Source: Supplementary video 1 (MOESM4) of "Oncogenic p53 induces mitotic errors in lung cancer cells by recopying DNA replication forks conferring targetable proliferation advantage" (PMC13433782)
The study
The authors study mutant p53 in human lung cancer cells, looking at DNA replication, cell division and tumour growth. They compare lines carrying mutant p53, with or without p53 depletion by shRNA, and lines with wild-type p53.

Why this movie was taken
It is one of a set of live recordings of cells entering and leaving mitosis. The cells are H1048 (p53-R273C), mock-depleted (label "H1048 shCT"), so they keep their mutant p53; no drug is mentioned. They stably express GFP-tagged histone H2B (green), which marks chromatin. Left panel: green fluorescence alone on black. Right panel: apparently the same field with green laid over a grey transmitted-light image (not stated in the paper). Spinning disc confocal microscope. The figure legend gives 5 min per image, the methods 3 min for segregation analysis; it is unsure which applies. 30 frames; no clock or scale bar is seen in the two frames checked.

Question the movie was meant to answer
How do the chromatin and the cell behave as a mock-depleted H1048 cell goes through division?

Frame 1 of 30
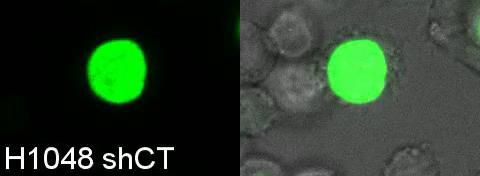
The cell at the centre is still undivided, its chromatin held in a single large nucleus, so the recording starts before chromosomes have visibly separated from one another. H2B-GFP is built into nucleosomes and so reports where the DNA is and how tightly it is packed. Here it fills a smooth, rounded territory, which suggests an intact nuclear envelope in late interphase, perhaps G2 or the very start of prophase. A few faint darker patches may be nucleoli or gaps between condensing chromatin, but the signal is close to saturation, so early condensation could be hidden. Only a thin, ruffled fringe of cytoplasm shows around the nucleus. Most neighbouring cells carry little or no reporter, so this cell's chromatin can be followed without overlap.

In a normal division, condensin compacts the replicated chromosomes, the envelope breaks down, and spindle microtubules capture the kinetochores and align them. The checkpoint delays anaphase until attachment is complete; then separase cuts cohesin, sister chromatids part, and an actomyosin ring divides the cytoplasm. These H1048 cells keep p53-R273C, which has lost much of wild-type p53's DNA-binding function. The movie can therefore show how faithfully they align and segregate chromosomes, as the reference for p53-depleted cells.

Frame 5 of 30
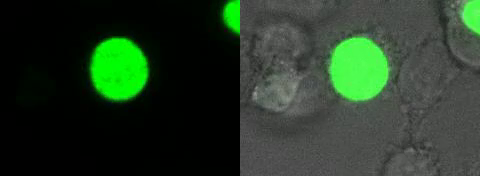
The cell has still not entered visible division: its chromatin stays in one smooth-edged nucleus of about the same size over four intervals, roughly 12 to 20 minutes depending on which interval applies. The outline keeps changing, angular on one side, then oval, then nearly round, so the nucleus is probably being pushed and turned by cytoskeletal forces through an envelope that still looks intact. Rounding as the cell prepares for mitosis is possible, but the shape fluctuates too much to call it a trend.

The H2B-poor patches also shift between frames and now appear as several small gaps scattered across the nucleus. Chromatin starting to condense in prophase could open such gaps; nucleoli moving through the optical section as the nucleus turns would look similar, and the near-saturated signal cannot separate the two. No individual chromosomes are resolved. The neighbouring cells are crawling and changing shape, one moving in beside this cell, so the culture is motile and apparently healthy.

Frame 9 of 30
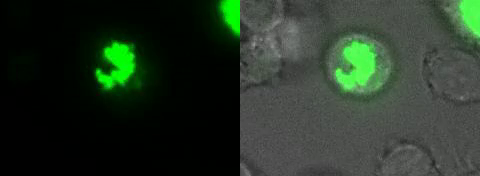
The cell has entered mitosis and is now in prometaphase, gathering condensed chromosomes around a forming spindle. The H2B-poor gaps first widen into clefts while the chromatin keeps a nucleus-sized, now angular outline, as in late prophase. This makes condensation the likelier reading of the earlier gaps, though nucleoli may have contributed. Within the next interval, 3 to 5 minutes, the smooth boundary is lost and stubby chromosome arms project outward, so the nuclear envelope has almost certainly broken down. Faint reporter signal in the cytoplasm could be unbound H2B released then, or out-of-focus glow.

The cell's ruffled edge meanwhile becomes a smooth circle, the rounding expected from cortical actomyosin tension and osmotic pressure, which makes room for a spindle. By now the chromosomes have drawn into a compact, open C. Microtubules capturing kinetochores and pushing on arms probably arrange them around the spindle, as in prometaphase rings of other cells. Alignment is incomplete: one arm of the C lags outside the main mass, and faint chromatin beside it may lie out of focus.

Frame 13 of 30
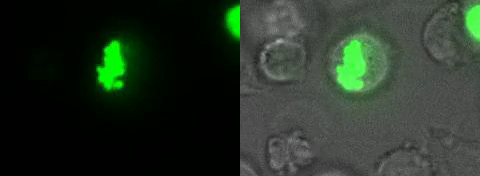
The cell is congressing its chromosomes toward the spindle equator, late in prometaphase. Within one interval the open C gives way to a ragged bar, the form expected of a plate seen edge-on, though spindle turning could account for part of this change. Kinetochore motors and microtubule growth and shrinkage probably pull the chromosomes to the equator, while chromokinesins push on their arms.

Alignment is still imperfect. Small chromatin bodies sit just off the ends of the bar, disappear once, then one reappears largely detached. They may be chromosomes that have not attached stably, or ones moving through the optical section. Unattached kinetochores would keep the checkpoint active, fitting the absence of sister separation after another 12 to 20 minutes.

The bar also rocks and lies toward one side of the rounded cell, probably because astral microtubules pull unevenly on the cortex. Nearby, a lobed, blebbing cell comes into view; it could be dying, so the culture may not be uniformly healthy.

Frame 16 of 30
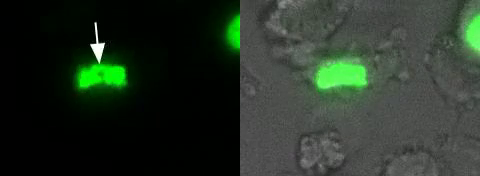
The cell stretches out of its round mitotic shape while its chromatin is pulled apart without separating cleanly, so anaphase has probably begun. Over 9 to 15 minutes the bar broadens, then opens into a K-shaped mass, with a block of chromatin joined to the main body by a narrow neck where the added arrow points. At that moment the cell changes from nearly circular to about one and a half times longer than wide, across the earlier plate. Spindle elongation in anaphase with chromatin still linking the two sets would produce both changes, though a neighbour flattening one side may add to the shape. Extra spindle poles or a tilted, unaligned plate could also produce the branching.

One interval later the chromatin is a compact, straight-sided bar lying nearly at right angles to the earlier plate, with a small H2B-poor gap near its middle, where the arrow now points. Two joined sets lying along the stretch axis fit this best. The visible outline hugs the long sides of the bar, leaving little room for spindle poles there, but the edge is blurred by ruffled neighbours. A metaphase plate that has turned, perhaps after extra poles clustered as in other cancer cells (PMC2719800), therefore remains possible.

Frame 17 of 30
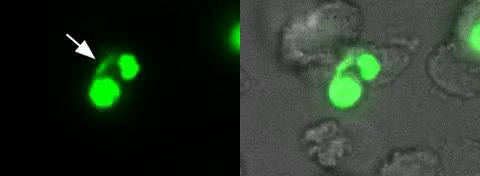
The cell has divided its chromatin into two masses but not cleanly: a strand of H2B-labelled chromatin still runs between them, where the arrow points. Cohesin cleavage and spindle pulling have probably carried the cell into late anaphase or telophase, fitting the compact, smooth-edged masses. This is a large change for one 3 to 5 minute interval, which favours separation having begun before the last bar, with that bar holding two joined sets; fast anaphase from a turned plate is still possible.

The strand arcs from the larger mass and fades near the smaller one, probably a chromatin bridge, though a stretched lagging chromosome is possible. Incompletely replicated or entangled sister DNA, fused chromosomes or merotelic attachment could each produce it; H2B cannot distinguish them. Its curve suggests it is not under strong tension. The unequal masses hint at uneven segregation, but tilt, focus and saturation prevent comparing DNA content.

The cell body is dividing too. The larger mass sits in a small, round outline, the smaller in an angular one, and a dark cleft between them opens beside the strand. This suggests a furrow cutting in more from one side, though neighbours and tilt blur its depth.

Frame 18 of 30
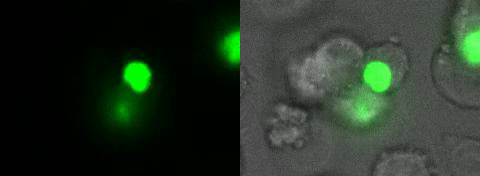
The two chromatin masses now appear to belong to separate daughter cell bodies, one of which has probably moved out of the focal plane. The lower mass fades to a diffuse glow within one interval, and the cell material around it blurs in transmitted light too, so a focus change is far likelier than loss of H2B or DNA. Rounded daughters that adhere weakly can shift height like this as they pull apart. The sharp mass lies at the edge of a rounded cell body, but overlap with neighbours leaves that assignment and completed cytokinesis uncertain.

The bridge is no longer visible. It may have been resolved, broken or drawn into a daughter, or may simply lie outside the optical section. A blunt lobe on the sharp mass points toward its sister and could be retained bridge chromatin or ordinary telophase shape. If this is the formerly smaller mass, it now looks larger, which weakens the earlier hint of unequal segregation.

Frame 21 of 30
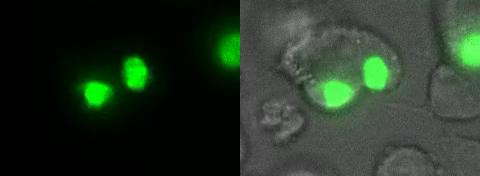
The division has left two separate chromatin masses, and at least one is probably rebuilding an interphase nucleus. The faded mass comes back into view within one interval, still softer than its sister, so its fading was indeed a height change, not loss of DNA. Over 9 to 15 minutes, the sharper mass loses its lobe, becomes a smooth oval and develops uneven H2B signal, as expected when chromatin decondenses inside a reforming envelope. A focus shift could contribute, because a neighbouring nucleus also dims. The other mass stays compact but goes from horned to blunt-cornered, perhaps lagging slightly or seen at another angle.

No bridge reappears with both masses in view, which favours its resolution, breakage or retraction, though a thin strand could escape detection. No separate micronucleus is resolved.

The daughters first occupy two rounded bodies, each with its own edge and a deep cleft between them, so the furrow cut in far. An unlabelled neighbour is wedged against both. By this frame their outer edges run into the neighbour's as one outline, with a notch left between the two nuclei. They are probably spreading against that neighbour, but abscission is not shown and a furrow that later gives way cannot be excluded without a membrane marker.

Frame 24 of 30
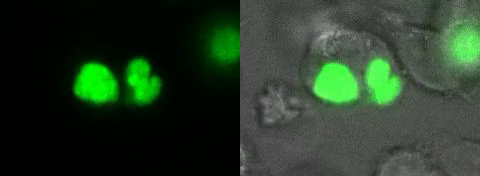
Both daughter nuclei are expanding as they return to interphase, but they are taking different shapes. Over 9 to 15 minutes the compact mass loses its corners and roughly doubles in visible area, most quickly at first, so it no longer seems to lag as I suggested. Chromatin decondensation and protein import through new nuclear pores probably drive this swelling, though turning or refocusing may add to it.

The sister nucleus, which had looked like a smooth oval, develops a deep cleft on its outer side and a shallower notch facing its twin. The envelope may have sealed around chromosomes that were not tightly gathered, or around an imprint left by the spindle pole. Earlier bridge tension is another candidate, but no bridge is seen now. The lobes remain joined, so this is not a clear micronucleus.

The nuclei now lie side by side beneath one domed outer edge. A notch still indents that edge between them, and a faint line runs inward from it toward the top of the dome. This fits two daughters pressed together better than one binucleate cell, although the line is weak and the unlabelled neighbour may supply part of it.

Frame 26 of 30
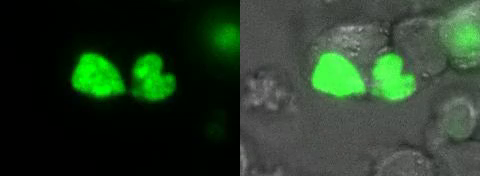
The daughter nuclei are moving slightly apart while reaching toward each other at their bases, so they are probably still tethered. Over 6 to 10 minutes the blunt nucleus becomes triangular, with its sharpest corner toward its sister. Opposite this tip, the cleft nucleus shows a dimmer lobe that partly fills its inner notch. A faint, narrow band of H2B signal now spans the small gap between the tips, brighter than the blur of the two nuclei should leave there. It may be a thin chromatin bridge drawing the nuclei into points, which weakens my reading that the bridge was resolved. It could also be two dim, tapering tips too close to resolve, and cytoskeletal forces during spreading could shape the nuclei as well.

Both nuclei become more mottled in H2B, and the cleft one enlarges, consistent with continued decondensation and import. Its outer cleft persists, suggesting that the reformed envelope has set this shape.

The dome flattens and ends above the cleft nucleus, so it may be an overlapping, reporter-poor neighbour. Beneath the nuclei the notch has gone: one nearly straight edge now runs under both, with granular material between. The daughters may have flattened against each other, or the furrow may have regressed; whether cytokinesis is complete remains unresolved.

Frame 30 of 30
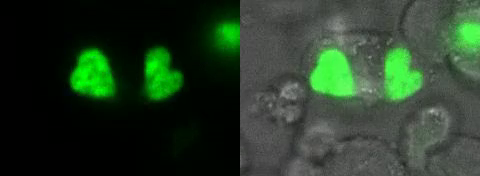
The daughter nuclei appear to lose whatever was drawing them toward each other. For the first two intervals their facing tips stay sharp and closely opposed at the base, with a faint, narrow H2B signal still spanning the gap. The cleft nucleus then loses its tip as this signal weakens. One interval later it is no longer detectable and the sister's tip blunts, leaving two nearly straight faces across a gap about three times wider. This sequence is what a thin chromatin bridge under tension would give if it broke or was resolved and both envelopes recoiled; in other human cells bridged nuclei stretch along the bridge, and deform less when bridges break (PMC12528419). It supports a lasting tether over my early reading of prompt resolution. The link is near the limit of detection, however, and release of cytoskeletal pull or nuclear turning could look similar.

Granular cytoplasm fills the widening gap above an edge that still runs beneath both nuclei, with no clear boundary between them, so a binucleate cell regains some weight. In other cells an unresolved bridge can make the furrow regress (PMC8699595). The cleft and mottled H2B persist into early interphase, with no separate micronucleus resolved. The recording thus ends with two nuclei after an imperfect segregation, and cytokinesis unproven.

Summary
The H1048 cell, which keeps p53-R273C, goes from one interphase or prophase nucleus to two nuclei through an imperfect mitosis. Times span the 3 and 5 min intervals. By frame 9 (24–40 min) the chromosomes are condensed, the smooth nuclear boundary is gone and the cell has rounded, giving its spindle room. Spindle microtubules then probably gather the chromosomes into a ragged bar, with small bodies off its ends (frame 13, 36–60 min). The cell then stretches across this bar as the chromatin opens into a K (frame 15), probably anaphase beginning with the sets still linked. Two chromatin masses appear, joined by a curved H2B strand (frame 17, 48–80 min), probably a bridge of DNA that failed to separate cleanly.

The strand is not seen in the next frame, and the masses come to lie in two rounded bodies (frames 19–20). Both then swell and become mottled, as expected when envelopes reform and chromatin decondenses (frame 24, 69–115 min). One nucleus stays cleft. Pointed nuclear tips face each other across a faint H2B link, which fades as the tips withdraw, and the nuclei end well apart (frame 30, 87–145 min).

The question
The movie answers partly. It shows clearly that this cell condenses its chromatin, rounds up (frames 7–9), divides the chromatin into two masses and rebuilds two nuclei (frames 17–30). An arrowed strand links the masses in frame 17, so segregation is probably faulty, although a stretched lagging chromosome could look alike. Frames 15–16 suggest linked sets in anaphase, but tilt and a turned plate may contribute. The movie does not establish how the strand ended, whether DNA was shared equally, or whether cytokinesis finished: a furrow cut in far by frames 19–20, but frames 26–30 show one edge beneath both nuclei, which allows pressed daughters or furrow regression. In the companion movie, a p53-depleted H1048 cell parts two parallel chromatin bars with a clear furrow and no visible strand. One cell of each kind cannot show that mutant p53 caused the defect or set its frequency.

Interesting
1. The two nuclei point toward each other across a faint H2B link long after the first strand disappears, then lose their tips and part (frames 26–30). A thin bridge may have persisted and then released. Confidence is moderate, since two dim tips or cytoskeletal pull could look the same. Staining for PICH, BLM and LAP2β, or cutting the link by laser and watching for recoil, would test it.

2. Only one daughter nucleus develops a lasting deep cleft (frames 24–30). Its envelope may have sealed around poorly gathered chromosomes. The shape is clear, the cause uncertain: nuclei also look lobed after the clean division of the p53-depleted cell, so a cleft alone does not mark faulty segregation. Imaging lamin, BAF and centrosomes in three dimensions would separate this from a spindle-pole imprint.

3. The chromatin becomes K-shaped just as the cell elongates, then forms a bar nearly at right angles to the earlier plate (frames 15–16). Linked sets in anaphase fit best, but transient multipolarity leaving merotelic attachments, or plate tilt, could mimic this. Confidence is low to moderate. Live tubulin and centrin with z-stacks would show the poles, and kinetochore labelling would show whether the strand was merotelically attached.

